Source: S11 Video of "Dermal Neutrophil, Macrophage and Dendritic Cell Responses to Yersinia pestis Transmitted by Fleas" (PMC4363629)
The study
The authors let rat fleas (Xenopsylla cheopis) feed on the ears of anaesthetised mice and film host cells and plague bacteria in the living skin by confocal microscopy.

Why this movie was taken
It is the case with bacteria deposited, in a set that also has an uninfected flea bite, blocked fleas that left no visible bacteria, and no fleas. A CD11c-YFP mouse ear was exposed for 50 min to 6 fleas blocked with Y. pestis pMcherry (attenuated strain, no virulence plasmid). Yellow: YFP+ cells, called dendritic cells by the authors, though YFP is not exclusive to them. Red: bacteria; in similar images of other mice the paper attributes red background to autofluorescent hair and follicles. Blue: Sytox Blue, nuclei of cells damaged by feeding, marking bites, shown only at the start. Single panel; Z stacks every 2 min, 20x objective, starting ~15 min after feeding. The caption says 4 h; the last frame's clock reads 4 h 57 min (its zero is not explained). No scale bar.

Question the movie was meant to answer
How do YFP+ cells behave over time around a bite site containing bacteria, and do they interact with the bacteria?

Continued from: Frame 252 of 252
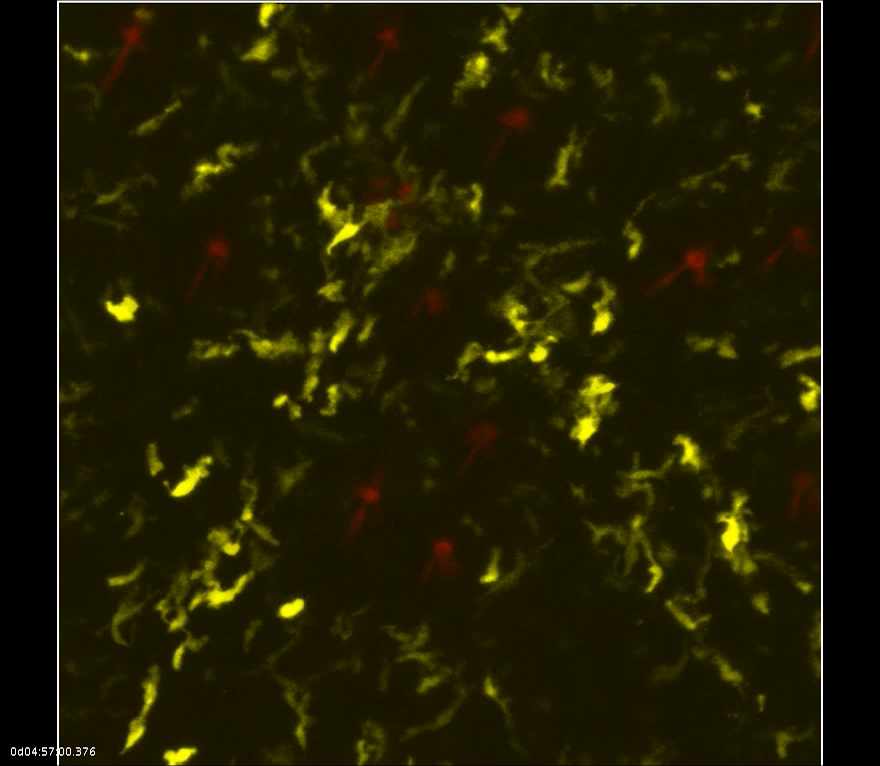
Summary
Dermal CD11c-YFP cells are resident sentinels that sample skin by extending and retracting processes, probably through cycles of actin-driven protrusion and actomyosin contraction. At the start, branched and compact cells lie scattered around two groups of Sytox-positive nuclei, probably bites. The opening is a held picture, so its stillness is not biological; the clock reads zero at frame 53.

Over the first 1 h 40 min, most bright cells hold their places while dimmer ones reshape. Remodelling then quickens: the share of YFP+ area that changes between successive stacks roughly doubles by the end. From about 2 h 40 min, a dim YFP+ cell moves onto the candidate bacterial mass, and its signal overlies the core for most of the next hour. Two bright cells near the mass each come about two body lengths closer. Clusters also build left of the lower bite and on either side of the upper bite, while YFP+ signal over the whole field rises only slightly, so this is mainly redistribution.

From just before 4 h, the mass fades and becomes patchy. A cell below it extends a straight process to its edge at 4 h 19 min, withdraws, then probes again and stays. By 4 h 57 min YFP+ signal around the remnants is about three times its starting level. The lower bite's damaged zone itself stays sparse.

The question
Partly answered. YFP+ cells become more active and gather, but not only at the deposit: compare frames 53, 161, 227 and 251. Interaction with the mass is more than a brief touch. A dim cell moves onto it in frames 161–173 and overlaps it to about frame 201, a process reaches its edge in frames 225–227, and YFP+ material borders it at the end. Projection cannot prove contact, and no mCherry signal is visibly carried inside a cell, so uptake is not shown, though single bacteria could be missed. The mass is only probably bacterial.

The companion movies, one each, limit what can be blamed on *Y. pestis*. Cells also remodel in the mouse without fleas. After an uninfected bite there is little rise in activity, and YFP+ signal at the main damage focus is unchanged. With blocked fleas that left no visible bacteria, activity rises and YFP+ cells do gather around damaged nuclei. The strongest local gathering is in this movie, but it had more fleas than any of them, so bite load, unseen bacteria and visible bacteria cannot be separated.

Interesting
1. Until about 3 h 45 min the candidate mass dims in step with the follicles, as bleaching would produce. Over the next hour its peak falls by about two thirds while follicles barely change, shortly after a YFP+ cell had lain over it. Bacteria could be dispersing, dying or being removed, by YFP+ cells or by unlabelled phagocytes such as neutrophils; a local depth change is possible. Confident of the selective loss, not the cause. Test: label neutrophils, use a viability reporter and count bacteria in full stacks.

2. The densest clusters form about four to six cell lengths beside the bites, not on them, and lack visible mCherry signal. Beside the lower bite, one bright compact cell keeps its place for nearly five hours while a dim cell crawls up to it, stays for over an hour and leaves. The cue could be damage, saliva, a vessel or signals between the cells. Confident of the clustering, not the cue. Test: label vessels and neutrophils, and track cells in three dimensions after clean and infected bites.

3. A bright cell at the lower right margin breaks into beads between about 1 h 15 min and 2 h 20 min. From about 3 h 25 min other YFP+ cells reach the remains and linger. This looks like a cell dying and its debris being inspected or cleared, but no death marker is shown then. Moderate confidence. Test: keep a death dye on throughout and look for fragments inside the visiting cells.

